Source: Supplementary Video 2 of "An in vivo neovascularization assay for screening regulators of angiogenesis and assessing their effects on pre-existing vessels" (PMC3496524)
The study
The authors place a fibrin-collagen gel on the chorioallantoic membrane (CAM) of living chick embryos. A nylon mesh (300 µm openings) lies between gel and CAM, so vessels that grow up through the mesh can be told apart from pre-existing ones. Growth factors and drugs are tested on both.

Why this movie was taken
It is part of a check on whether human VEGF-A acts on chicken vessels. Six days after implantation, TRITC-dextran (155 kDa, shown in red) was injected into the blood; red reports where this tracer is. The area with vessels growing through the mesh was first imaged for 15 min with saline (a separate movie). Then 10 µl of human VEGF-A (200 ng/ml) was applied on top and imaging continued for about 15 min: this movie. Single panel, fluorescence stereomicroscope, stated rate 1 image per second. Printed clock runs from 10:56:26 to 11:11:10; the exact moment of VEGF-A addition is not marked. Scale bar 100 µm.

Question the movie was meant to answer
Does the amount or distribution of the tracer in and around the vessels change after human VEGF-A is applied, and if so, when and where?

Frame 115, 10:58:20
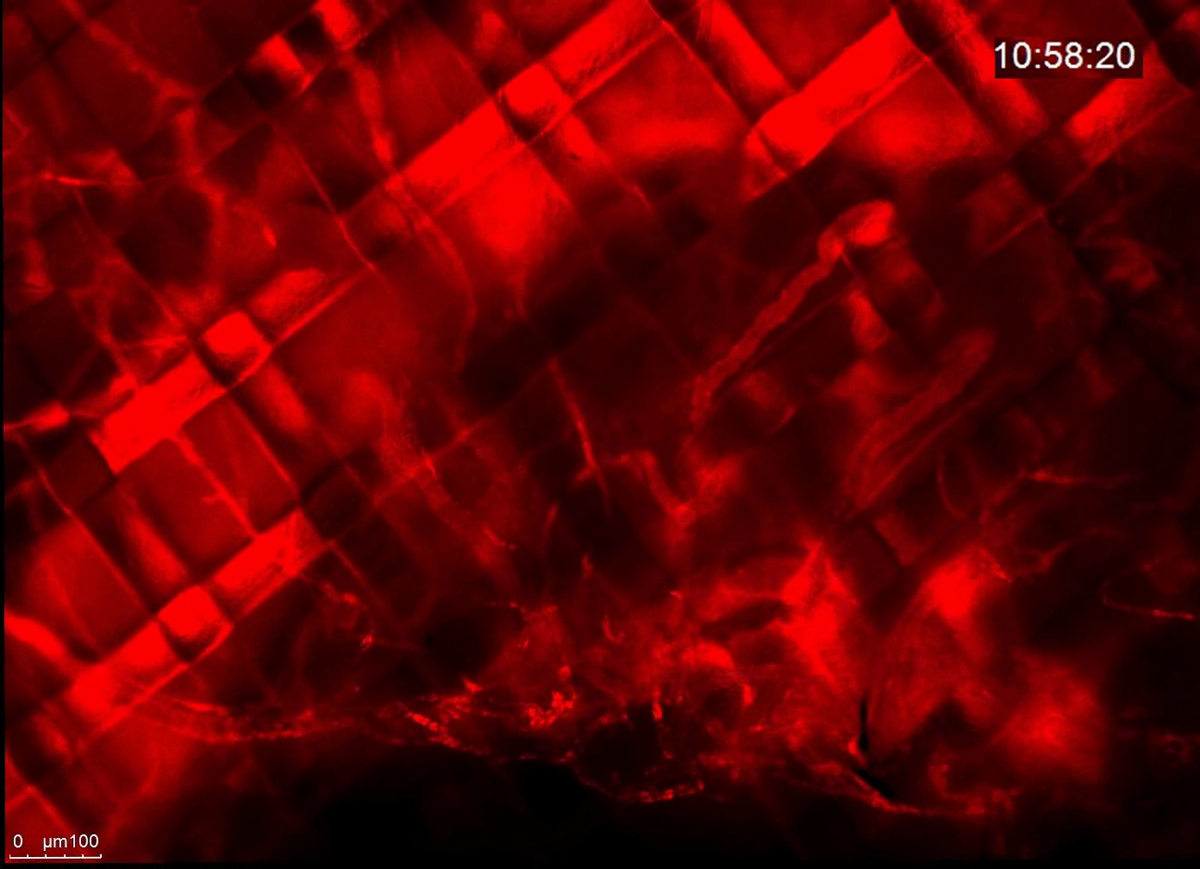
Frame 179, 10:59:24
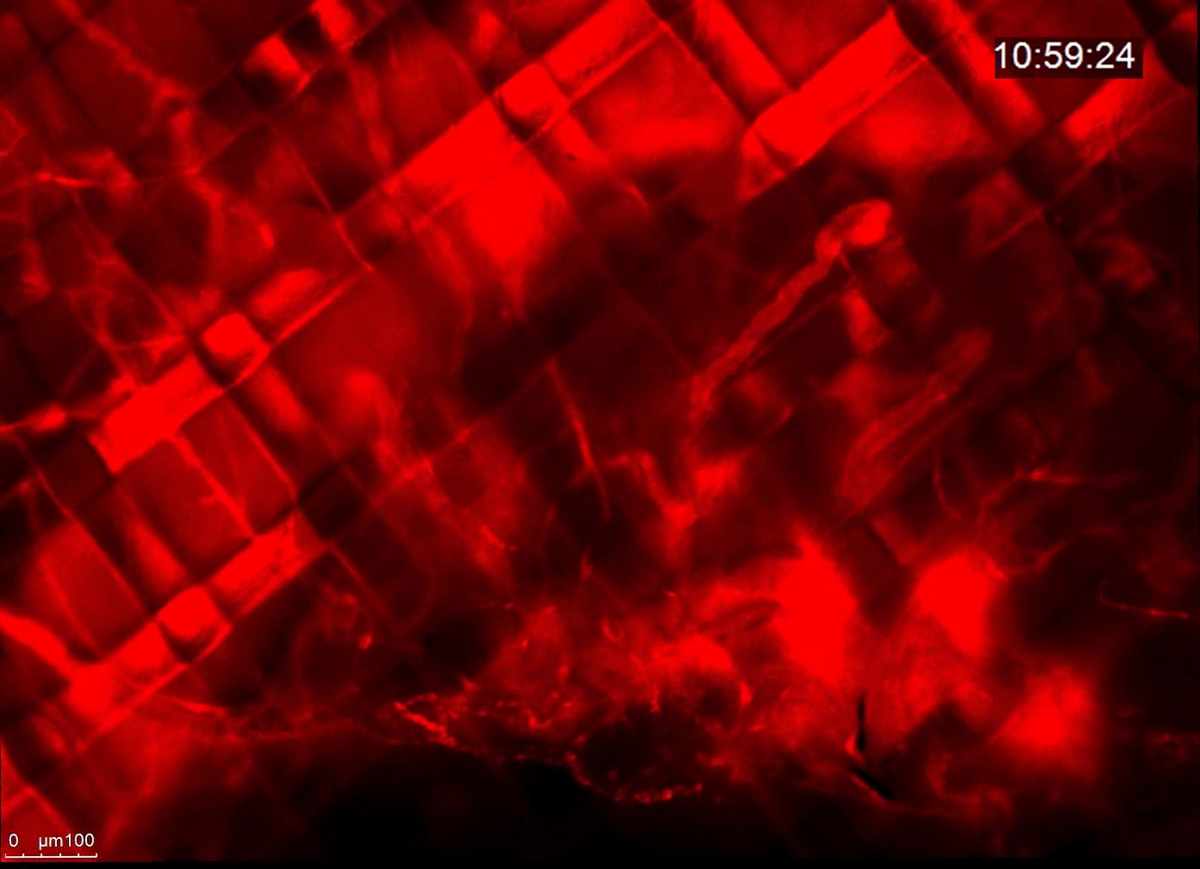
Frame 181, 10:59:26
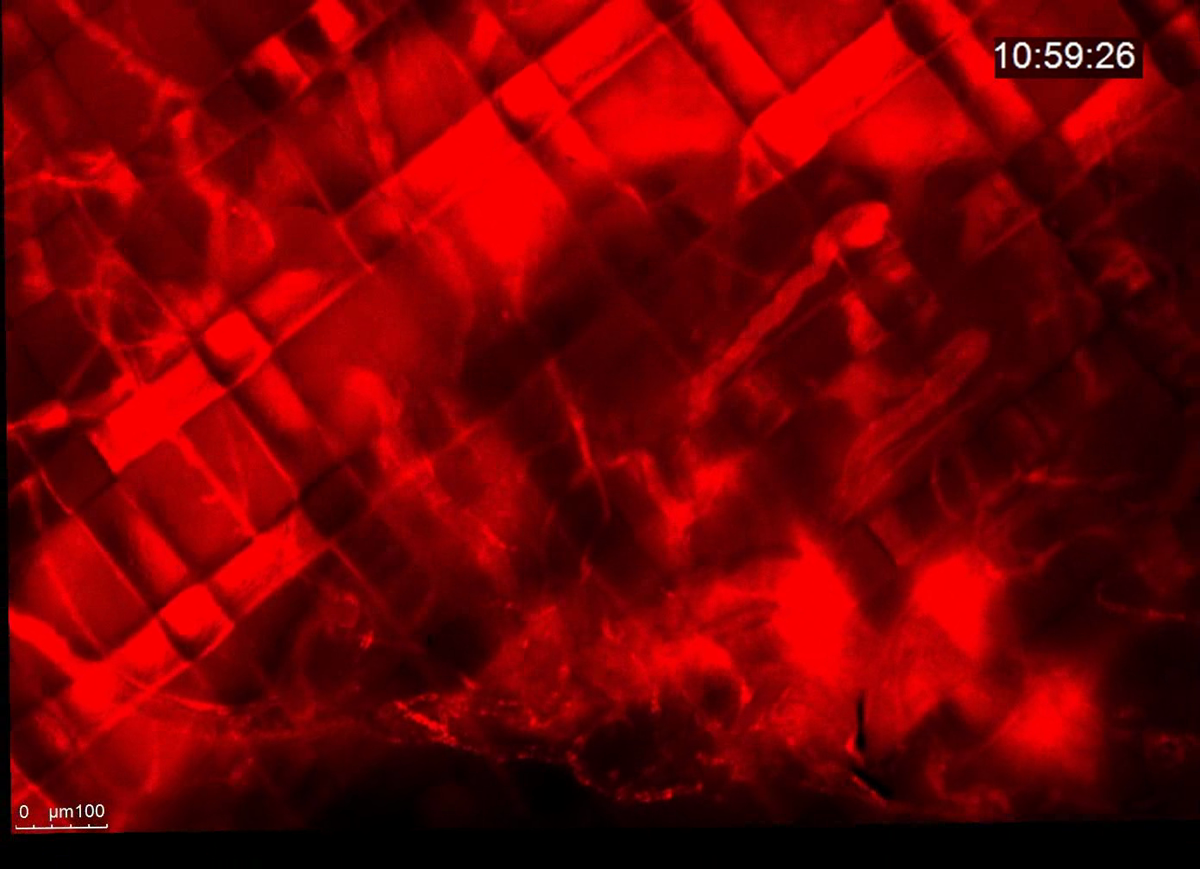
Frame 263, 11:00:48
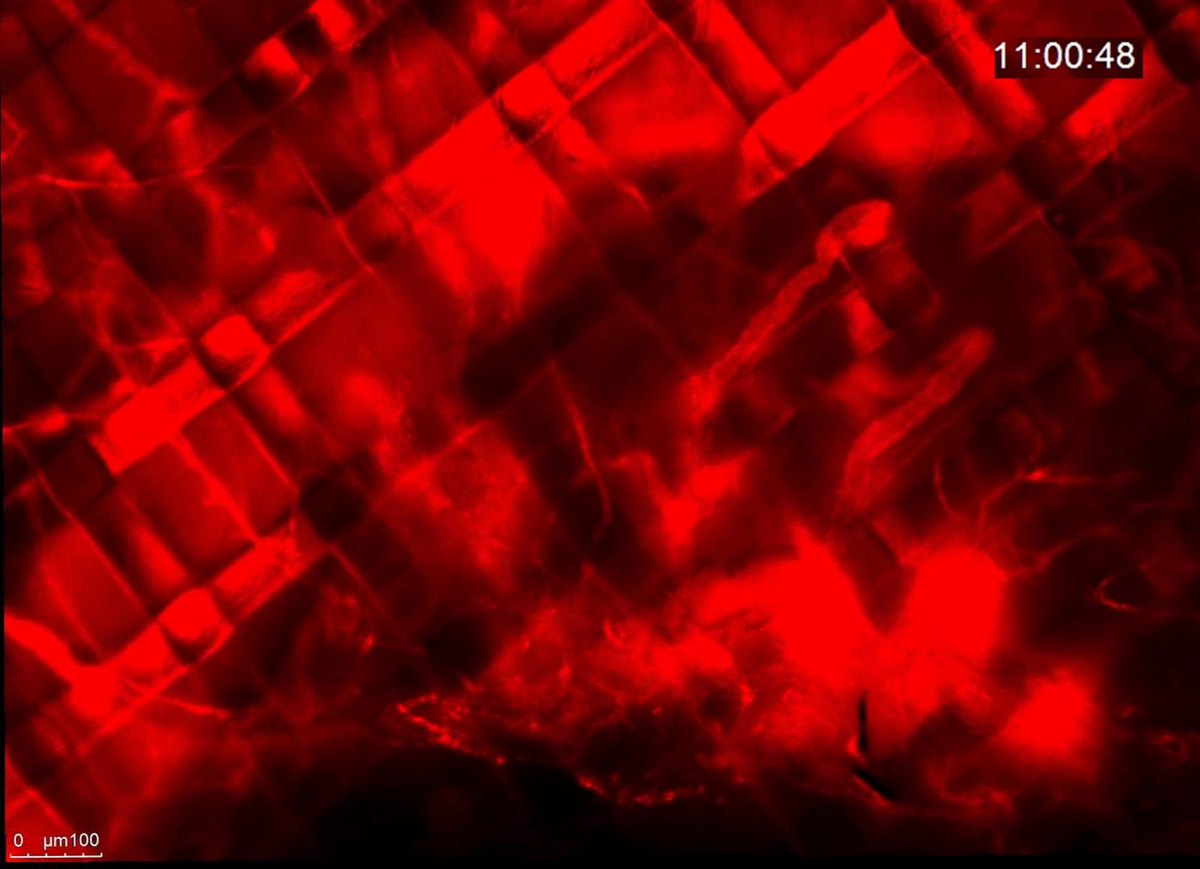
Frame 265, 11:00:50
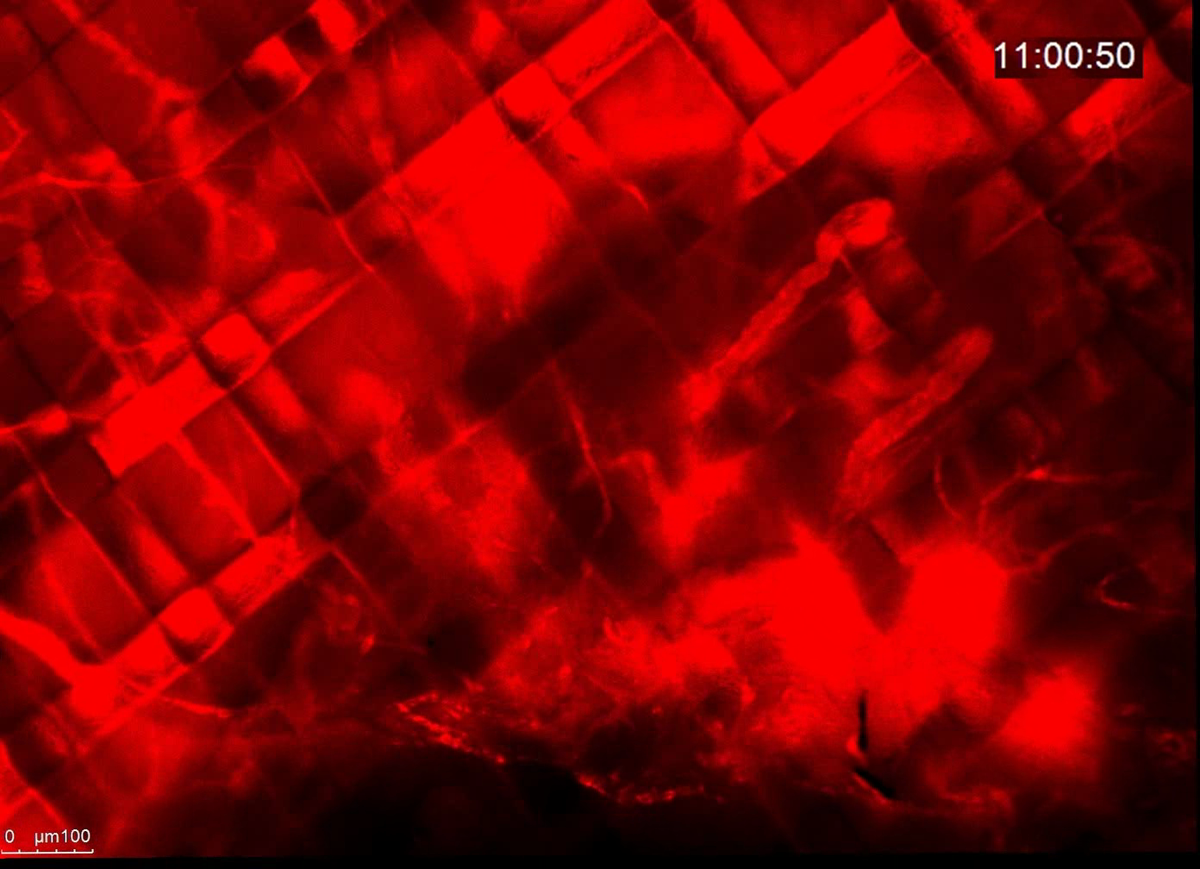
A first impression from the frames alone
One vessel loses, regains and finally loses its labelled plasma as nearby vessels leak. Seen: the lumen is full at frame 26, reduced to lines at 51-76, partly filled at 102-115, lined again at 127, filled at 177, still variably filled through 487, then fades by 531 and is nearly gone by 556. The surrounding gel is dark, so this is one of few vessels whose contents can be followed. Inference: perfusion became intermittent and then failed, perhaps because leakage lowered pressure downstream, because blood became packed with red cells, or because an upstream vessel constricted. This suggests a flow effect of the treatment beyond leakage. Depth change explains the slow, lasting loss poorly.

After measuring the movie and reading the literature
One vessel's fluorescent plasma empties and refills
In the movie taken after VEGF-A was applied, one thick vessel that stays evenly filled with fluorescent plasma throughout the saline movie is emptied by a front moving along it, partly refills and empties in bursts, and loses most of the label again about five minutes later, while nearby new vessels leak; why it does so is not tested.

What could not be tested comes first. Red cells, flow velocity, pressure and diameter are not visible in this movie, only one vessel in one embryo was measured, and saline always came before VEGF-A. Whether leakage precedes the first loss could be checked, and the answer did not support a simple causal story: 2 of 8 sampled pool points were brightening before frame 35, one at about that time, and five later.

The observation itself is sound. With frames registered and the vessel straightened, lumen brightness fell from 138 to 76 between frames 25 and 65, recovered in bursts to 166-178 by frames 329-487, then fell to about 120 while the background rose. Relative to background the recovery was partial, 1.70 against a starting 2.35, and the end value was below 1.1 by frame 555. In the saline movie the same vessel stayed between 2.1 and 2.9 for 14 minutes.

The new detail is movement. Four of six fitted transitions run from the lower end upward; the first loss takes from frame 35 to 55 (r = 0.996). Two of six show no order. A bright bolus also moves upward at frames 152-160. Nearby mesh contrast does not follow the losses, so a focus change explains the first losses poorly. However, the strip to the left also dimmed, and the final loss came just after a disturbance at about frames 475-487 amid heavy haze, so focus or swelling remains possible there.

In saline the lower end joins small branching neovessels, where leak pools later form. I infer, at about 45%, that plasma-poor blood from the leaking bed displaces the labelled plasma. Redirected flow from another branch is the main rival, at about 30%. Lumen texture changed faster than its surroundings in frames 53-471, so contents were changing then; before and after, the test cannot tell still from moving blood. The first reader's reading that perfusion failed is neither shown nor excluded.

The source paper reports only extravasation; Fig. 3 shows the vessel at 0 min and not at 12 min, without comment. The nearest opened paper, PMC6048163, reports leakage with lower red-cell velocity after VEGFA in mouse skin; PMC2394288 describes plasma-poor drainage vessels after a constricting tumour drug. What remains new is only the travelling, intermittent pattern in one vessel. Labelled red cells, fast confocal sections, several embryos and a prolonged saline control would decide the cause.

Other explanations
1. Redirected flow: blood from another branch with a different plasma share enters the vessel, leakage not the cause (about 30%). For: thin parallel labelled streaks appear across the wider vessel beside it at 51-151; most sampled pool points brighten only after the first loss.
2. Focus, depth or swelling hiding the vessel (about 10% for the first losses, 25% for the final one). Against: end-to-end fronts, moving bolus, reversal, stable mesh contrast. For: the left strip dims as well; the final loss follows within seconds a brightness disturbance at about frames 475-487, haze is heavy, and the thin vessel at right also loses contrast from about 480 to 600.
3. Upstream constriction (about 5%): not testable, no feeding artery identified.
4. Mechanical effect of the added drop, or light-and-dye injury after about 15 min of prior illumination (about 10%): saline had no such effect but came first, at lower light dose.
5. Photobleaching or display scaling: rejected, since it refills and the surroundings brighten.

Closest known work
Nearest: PMC6048163 (opened). VEGFA164 in mouse ear skin causes dextran leakage within about 2 min, dilation, and lower red-cell velocity in venules and capillaries, the velocity change tending to follow leakage. Same: a flow-related change alongside acute VEGF-A leakage. Different: averaged velocities there; here travelling loss and partial refill of labelled plasma in one vessel next to the leaking bed, in chick CAM, without velocity.
PMC2394288 (passages read): after AC7700, tumour drainage vessels lose plasma volume and keep stagnant erythrocytes; cause is arteriolar constriction.
PMC3315578 (search abstract only): dextran leakage in tumour-bearing chick CAM.
LEFT AS NEW: only the travelling, intermittent pattern in this one vessel.

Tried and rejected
Rejected: photobleaching and duplicated frames, focus as sole cause of the first losses.
Went against or did not support my reading: no front order in 2 of 6 fitted transitions; 5 of 8 sampled pool points rise after the first loss began; the left strip dims with the vessel; contrast ratio recovers only to 1.70 of 2.35; texture test cannot show stillness before or after; the final loss follows a disturbance at about 475-487.
Withdrawn: my earlier statement that contents barely moved before the first loss, since an evenly filled vessel gives no texture.
Inconclusive: saline-to-VEGF line profiles of the lower trunk, alignment imperfect; late dark lumen as a sign of red-cell packing, because of leak glow and mesh shadow.
The printed clock starts at 10:56:26 in both movies, so it cannot give the gap between them. Other literature searches gave no closer match.

